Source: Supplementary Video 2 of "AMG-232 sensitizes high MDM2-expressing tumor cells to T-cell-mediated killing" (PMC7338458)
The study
The authors co-culture human ovarian clear cell carcinoma lines carrying wild-type p53 with a cytotoxic human T-cell line (TALL-104, activated with IL-2). They test whether MDM2, a ubiquitin ligase that promotes p53 degradation, affects killing of tumor cells by T-cells, using siRNA or an MDM2 inhibitor.

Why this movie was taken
It accompanies the siRNA experiment in two lines with high MDM2 expression. Four panels, all with T-cells: left column OVMANA, right column OVTOKO; top row control siRNA, bottom row MDM2 siRNA. T-cells in suspension were added at two per tumor cell. Cells appear in greyscale. Red is ethidium homodimer-1 (1 µM), a dye that cannot enter intact cells and marks dead ones; it is not specific to tumor cells. Co-culture lasted 12 h; the frame interval is not stated for this movie (10 or 15 min for a companion video). No scale is given. The labels are not visible in the first frame.

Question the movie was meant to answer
Does MDM2 siRNA change tumor cell death during T-cell co-culture, compared with control siRNA, in each line?

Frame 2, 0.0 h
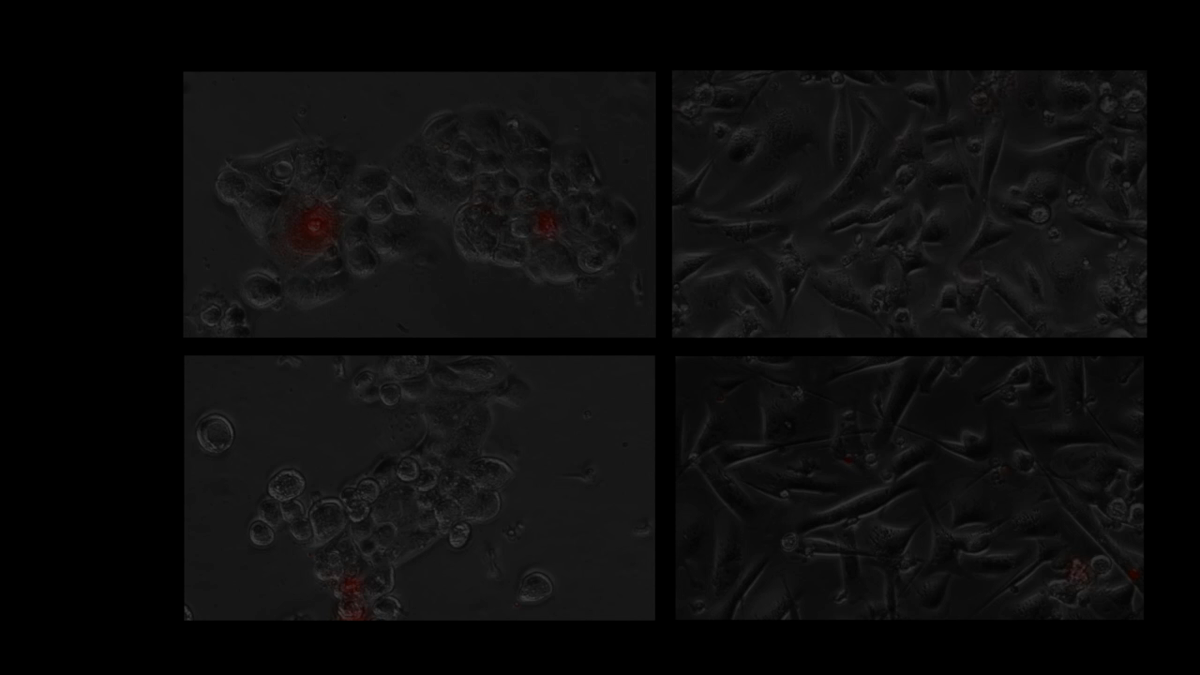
Two partners share each field: adherent clear cell carcinoma cells with wild-type p53, and TALL-104 T-cells added in suspension. From other work, TALL-104 cells kill many tumor lines without classical MHC restriction, attaching and releasing perforin and granzymes. Whether a struck cell dies depends partly on its own apoptotic threshold, which p53 can lower by inducing death-promoting genes. MDM2 normally keeps p53 scarce by marking it for degradation, so knockdown should let p53 accumulate and might make the same T-cell attack more lethal. Ethidium homodimer-1 reports the end of that process, when the membrane fails and the dye reaches nucleic acid.

At the start, most tumor cells exclude the dye. OVMANA cells hold together in compact epithelial islands, while OVTOKO cells spread singly as spindles and polygons. A few cells are already dead: two bright sites within the control OVMANA islands, a small group at the edge of the MDM2-siRNA island, and scattered spots in OVTOKO, so later death must be judged against this baseline. The MDM2-siRNA OVMANA island looks looser, with more rounded cells, perhaps from knockdown stress or simply the field chosen. Small round cells may be T-cells, but rounded tumor cells look similar, and no attack can be identified yet.

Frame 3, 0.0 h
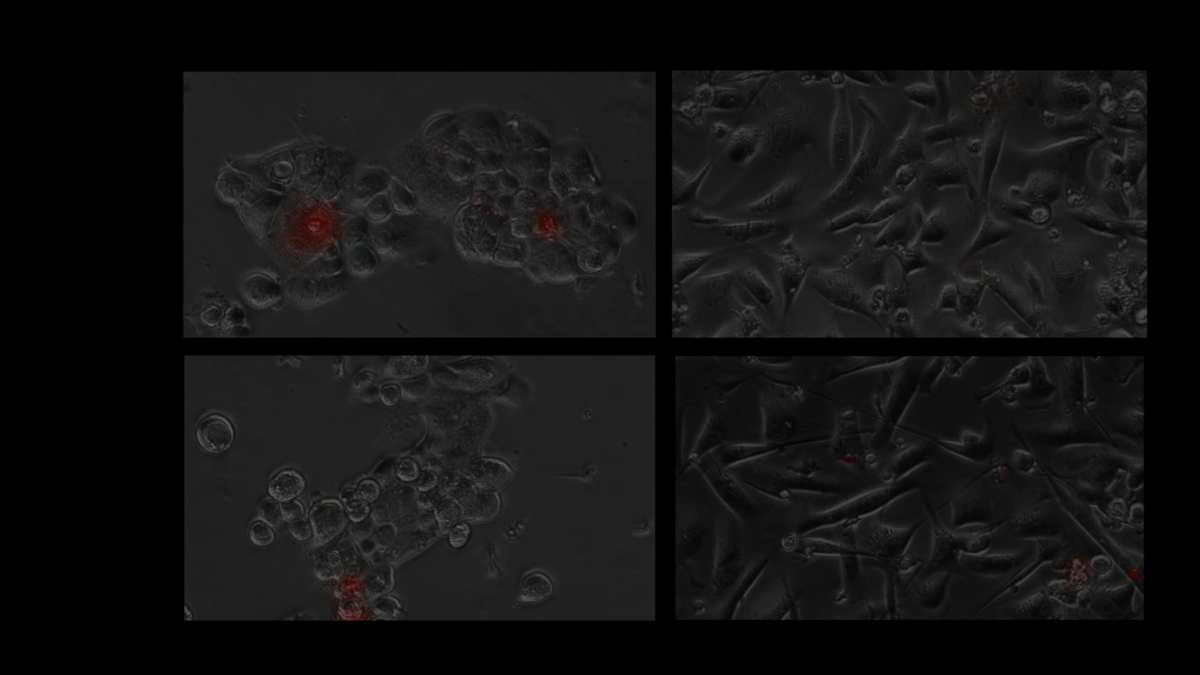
The co-culture has not moved on, because the movie is still showing the same recorded time point. The same tumor cells hold the same shapes and contacts in all four conditions, and ethidium homodimer-1 marks the same dead cells as before. The whole picture brightens as the movie fades in, so the stronger dye signal does not mean more death.

This stillness therefore says nothing about how fast T-cells settle, find targets or attach. Membrane failure in any case follows a T-cell attack with a delay, so the dye would miss one that had only just begun. The baseline stands, including the rounded but dye-excluding cells around the MDM2-siRNA OVMANA island, whose membranes are still intact.

One refinement: the larger signal in the control OVMANA island has a diffuse halo around a small core, so it is probably out-of-focus light from a dead cell or debris lying on the island, rather than several dying island cells.

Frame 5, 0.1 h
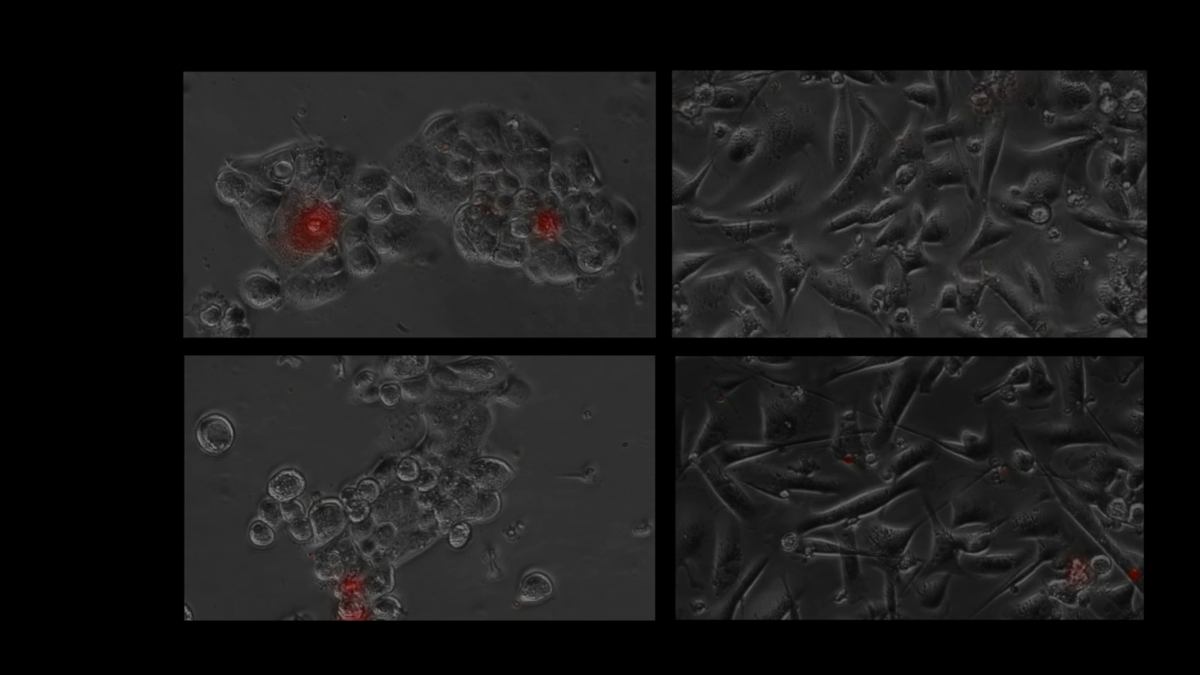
The co-culture is still at its starting state: tumor cells in all four conditions keep the same outlines and contacts, and no cell visibly rounds up, blebs or detaches. Even the loosely attached round cells around the MDM2-siRNA OVMANA island have not moved. Free T-cells normally crawl or drift within minutes, so this complete stillness suggests the movie is still holding its first time point while it fades in, rather than showing T-cells that fail to engage.

Ethidium homodimer-1 marks essentially the same dead cells. A few faint specks are now easier to see among the MDM2-siRNA OVTOKO cells and beside an isolated round OVMANA cell after knockdown, but the whole image has brightened, so they are probably small dead cells or debris already present. They should not be counted as early killing, and the two siRNA conditions cannot yet be compared for T-cell-induced death.

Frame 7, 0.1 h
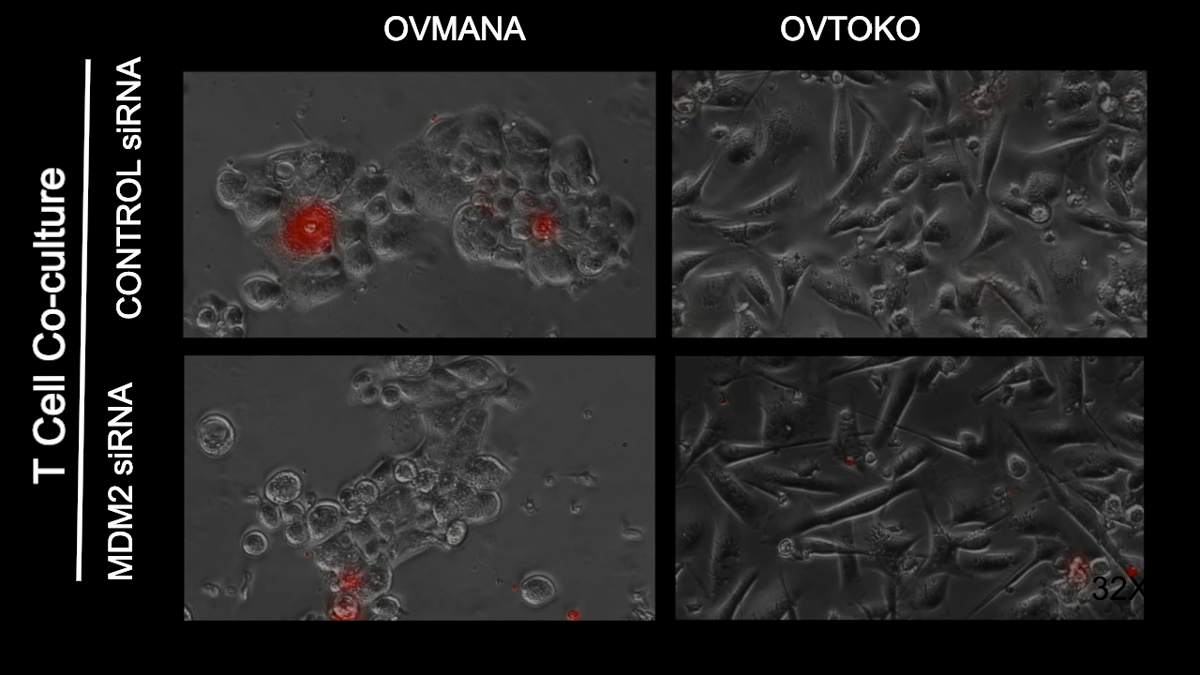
The co-culture now takes its first visible step, which supports the earlier suspicion that the movie was holding its opening time point. In the control OVMANA islands, cells at the outer edge of the left island pull in slightly and round up, and their borders stand out more clearly. This probably reflects ordinary actomyosin contraction and shifting adhesions. After MDM2 siRNA, loose OVMANA cells shift a little, and small bodies appear in the open space around the island. Some could be arriving T-cells, but debris is equally possible.

Ethidium homodimer-1 adds only a speck at the upper edge of the control right-hand island and a small spot far from the MDM2-siRNA island. Neither can be traced to a tumor cell losing membrane integrity. The large control signal sharpens in place, more likely a focus change than fresh death. OVTOKO cells mostly keep their spread shapes under both siRNAs, so no difference in killing is yet visible.

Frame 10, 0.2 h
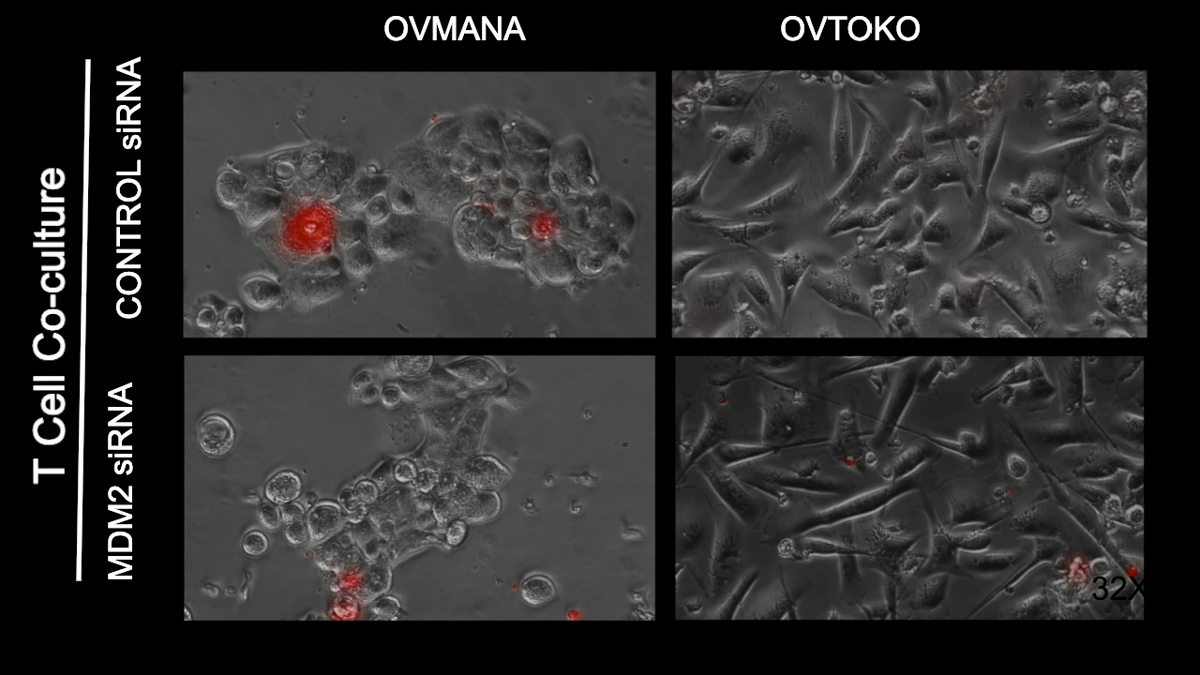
The co-culture did not visibly change over this interval. OVMANA cells keep every contact and outline in both siRNA conditions, OVTOKO cells stay spread, and even the loose round cells and small bodies around the MDM2-siRNA OVMANA island hold their exact positions. Live T-cells in suspension would be expected to drift or crawl, so the movie is probably repeating one recorded time point, with real change arriving in steps. This stillness therefore says nothing about whether T-cells are engaging their targets, and it cannot settle whether the small bodies are T-cells or debris.

Ethidium homodimer-1 marks the same dead cells. The slight flicker of the faintest specks among MDM2-siRNA OVTOKO cells is too small to count as dye entering or leaving a cell. No additional tumor cell has lost membrane integrity, and MDM2 knockdown still shows no effect on killing in either line.

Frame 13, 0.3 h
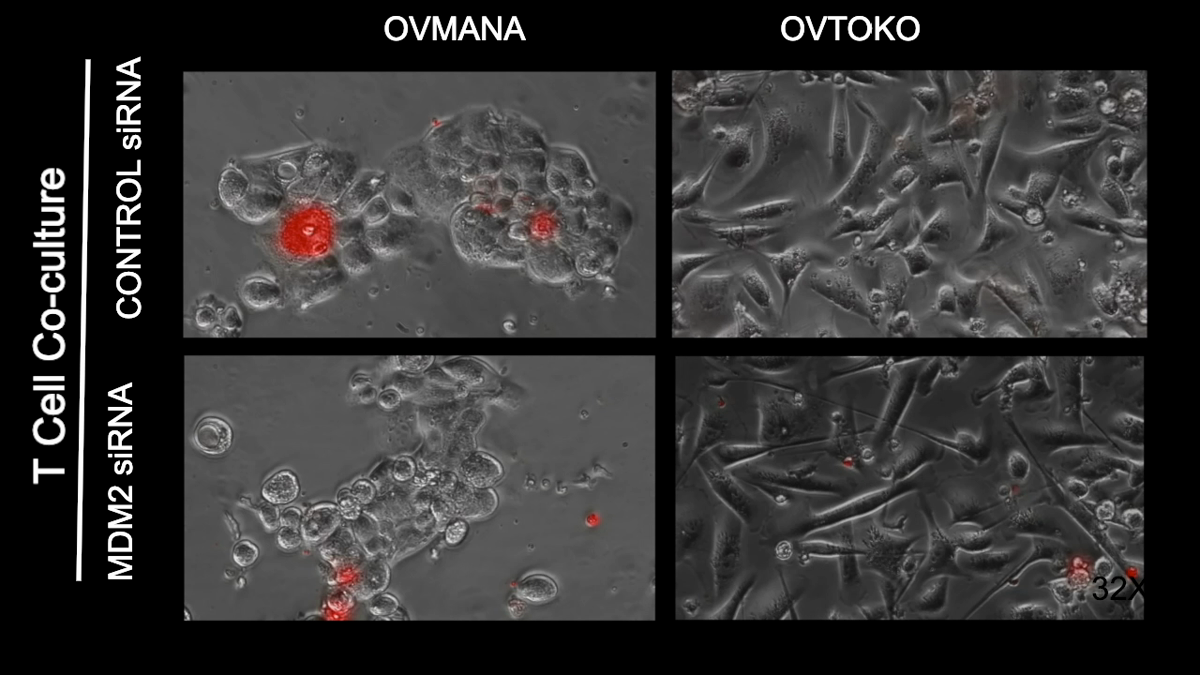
Motile cells, probably TALL-104 T-cells, are now reaching the OVMANA islands as the recording takes its next step. After MDM2 siRNA, a slender, elongated body appears against a small round cell beside the island. Its shape fits a polarised, crawling lymphocyte and makes T-cells more likely than debris for at least some of the small bodies. Similar small bodies now lie along and below the control islands. Contact alone does not show a lethal hit, and the touched cell still excludes ethidium homodimer-1.

The isolated large round OVMANA cell after knockdown shows a clearer internal compartment, perhaps a vacuole or an engulfed cell, with its membrane intact. A compact dead body appears in the open space as another disappears from the lower edge, so it may have drifted rather than newly died. The existing dead groups in both conditions stain somewhat more strongly, but no intact tumor cell clearly becomes dye-positive. OVTOKO cells stay spread, so knockdown has no demonstrable effect yet.

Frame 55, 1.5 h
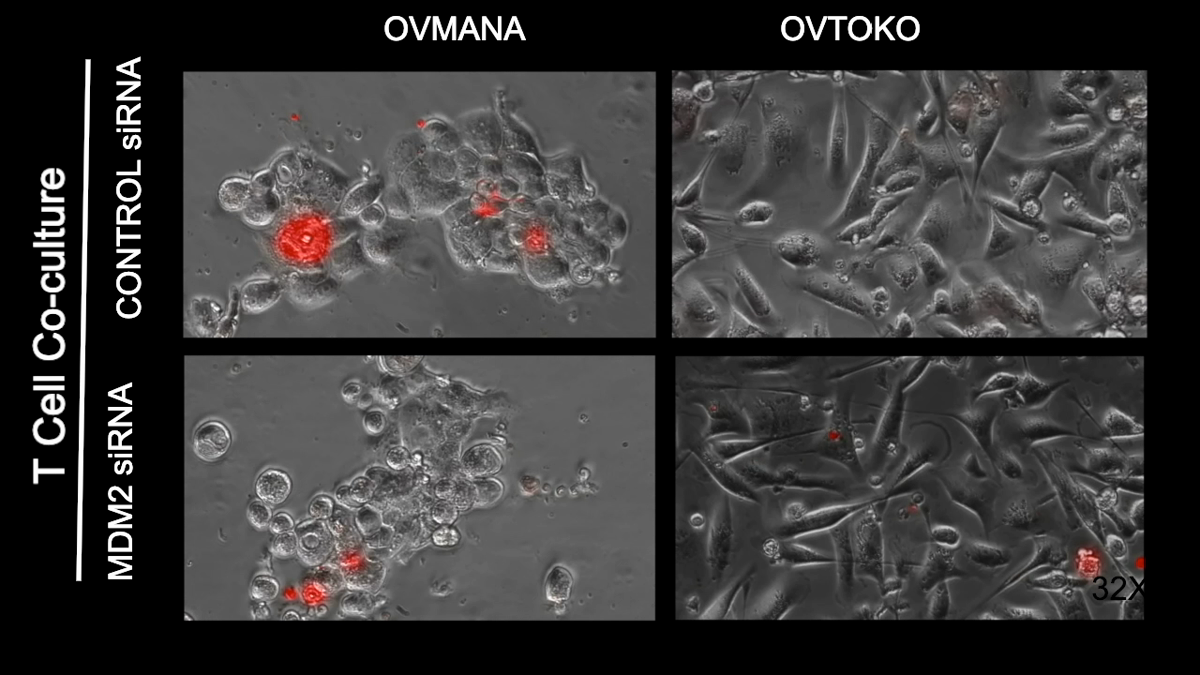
The tumor cells are now remodelling their shape and adhesion faster than they are losing membrane integrity. In control OVTOKO, some spread cells on the left side of the field pull in to compact, rounded bodies and leave open substrate, yet exclude ethidium homodimer-1. Contraction, preparation for division or early injury could each cause this. MDM2-siRNA OVTOKO cells also shift and reshape, but most stay spread and dye-negative.

After MDM2 siRNA, the OVMANA island's rounded edge cells rearrange. Beside its dead group, one cell becomes coarsely granular with faint staining, making it a candidate for dying, though neighbouring glow may contribute. The compact dead body seen earlier in open space drifted away, supporting displacement rather than fresh death. An isolated OVMANA cell draws out into a teardrop with a stained speck at its tip, while slender, probable T-cells touch it at about 0.6 and 1.3 h. Its body excludes dye, so these contacts have not been lethal so far.

In control OVMANA, a faint site among packed cells of the right-hand island strengthens about fourfold between 0.4 and 1.4 h. The dye follows the borders between cells, so a dead cell is probably squeezed between living neighbours, though a focus change could contribute. A slender body, possibly a T-cell, stretches from the small cluster beside the left island. Killing does not yet clearly differ between siRNAs.

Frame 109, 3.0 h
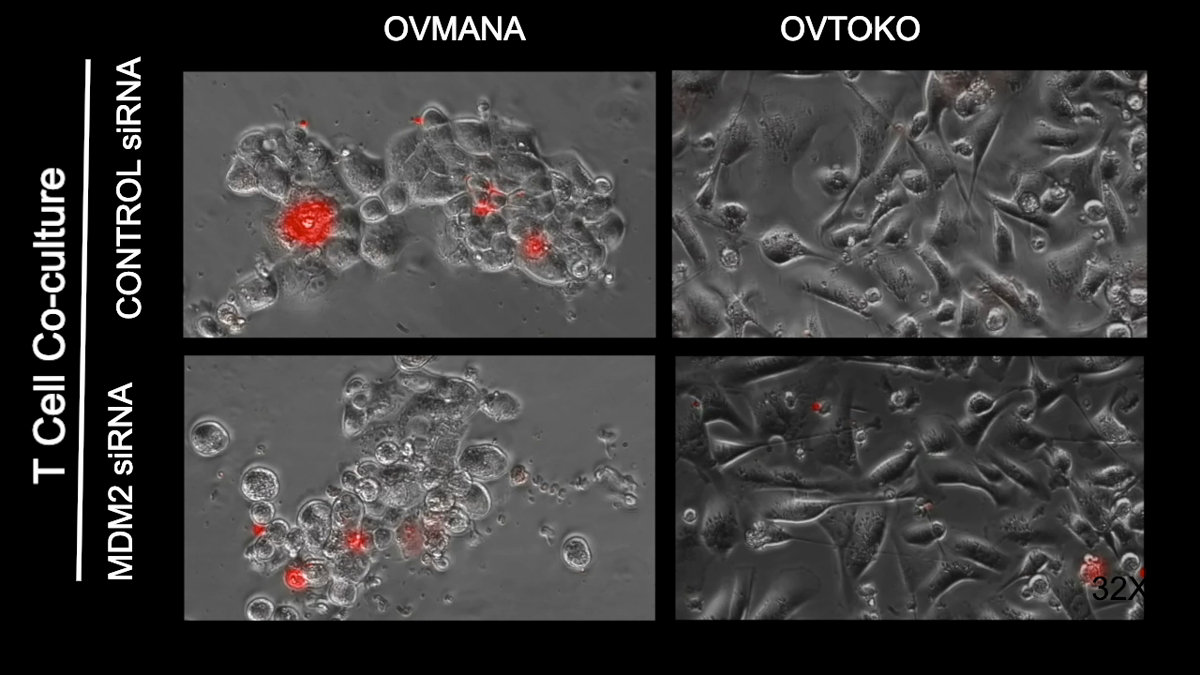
After MDM2 siRNA, the OVMANA island gains its first convincing candidate for new death: a diffuse ethidium homodimer-1 patch emerges around 2.1 h among crowded round cells in its lower part and strengthens steadily to 3 h, beside the older dead group. Gradual onset within the island suggests membranes failing, perhaps after a T-cell hit or spontaneous apoptosis favoured by p53, although a dead cell moving into focus is possible. The neighbouring stained fragment simply travels away along the island's edge.

Away from the island, the teardrop-shaped OVMANA cell rounds up by 2.4 h with one and then two slender, probable T-cells at its surface, one linked by a thin tether. It still excludes dye, apart from stained specks at or near its surface, so attachment alone has not killed it.

Control OVMANA cells stay cohesive; the left island's outer cells tighten together, and its three main dead sites persist without clear additions. On its tail, one cell blebs near 2 h yet excludes dye. The slender body below becomes a lobed, granular cluster with faint staining, so it may be a dying cell rather than a crawling T-cell.

More OVTOKO cells round up under both siRNAs without taking up dye, so rounding is not yet membrane-failing death. One patch is only a hint of greater killing after knockdown.

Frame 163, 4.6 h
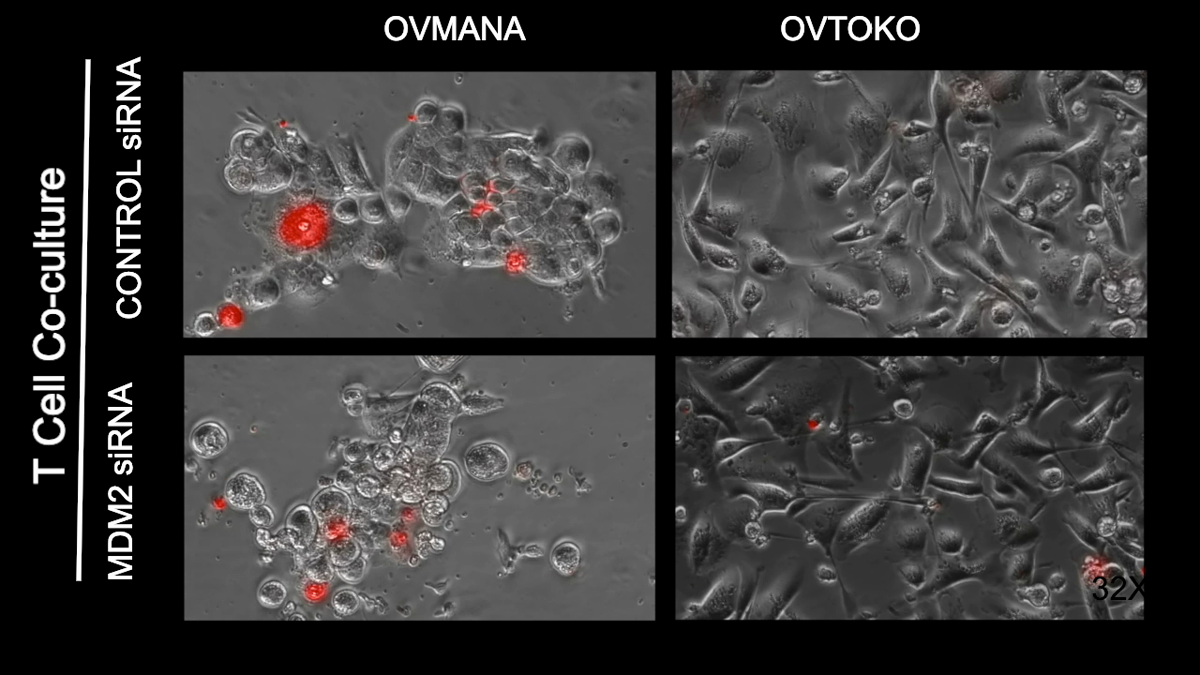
Control OVMANA now shows its clearest new death. The lobed, granular, faintly stained body at the end of the left island's tail shrivels and blebs, then fills with ethidium homodimer-1 between 4.1 and 4.3 h and rounds out. This supports the earlier suspicion of a dying cell. Blebbing followed by abrupt leakage fits apoptosis ending in membrane rupture, but no T-cell attack is visible, and its identity as a tumor cell is only probable.

After MDM2 siRNA, death advances more diffusely. The earlier dye patch resolves into two compact bodies, and the cells above it turn coarsely granular with weak staining, probably early leakage. A lobed, fragmenting cell appears at the lower edge by 3.5 h. The island also loses cohesion: a large, dye-excluding cell separates from its side and the upper sheet contracts.

OVTOKO cells reshape and retract under both siRNAs without clear new dye uptake. Damage looks broader in knockdown OVMANA, but T-cell killing cannot be separated from knockdown stress.

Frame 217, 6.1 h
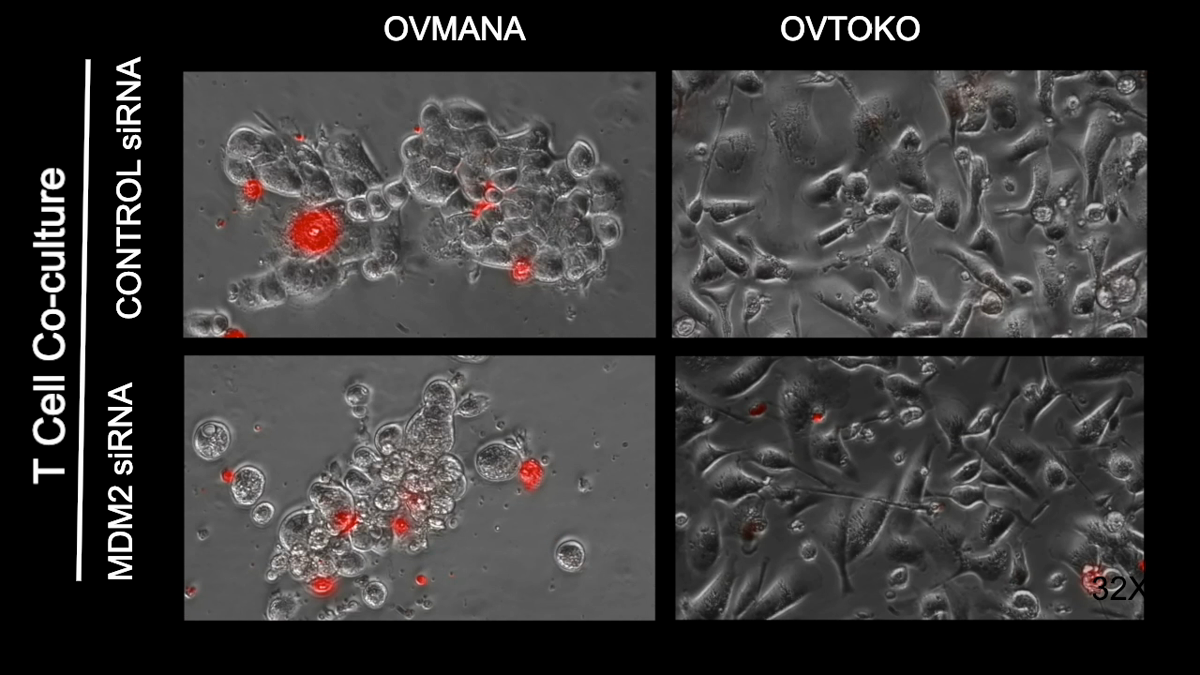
T-cell-like cells are now gathering on tumor cells, and death continues under both siRNAs. After MDM2 siRNA, a strongly ethidium homodimer-1-positive body appears beside an isolated OVMANA cell at 5.1 h with slender, probable T-cells clinging to it, and by 5.6 h lies against the large detached cell. It arrived already stained, so its death was not captured, and both OVMANA cells still exclude dye. Within the island, staining among the granular cells strengthens from about 5.3 h, supporting progressive leakage. A thin, spread cell on the upper sheet retracts its lamella between 4.8 and 5.1 h, without membrane failure.

Control OVMANA loses a cell in place: a round, granular cell at the left island's edge spills granular material by 5.5 h, and a strongly stained body protrudes from that spot by 5.6 h. A dead cell that began inside the right-hand island now sits at its lower border, probably extruded by its neighbours.

MDM2-siRNA OVTOKO gives the clearest candidate so far for T-cell-linked death: a cell that carried a round, phase-bright cell and smaller, shape-changing, probable T-cells turns granular at 5.3 h, blebs and slowly takes up dye from about 5.7 h. Sequence alone does not prove a lethal hit. The other new dye spot there was a small motile body, so it is probably a dead T-cell. Control OVTOKO shows only weak, diffuse staining.

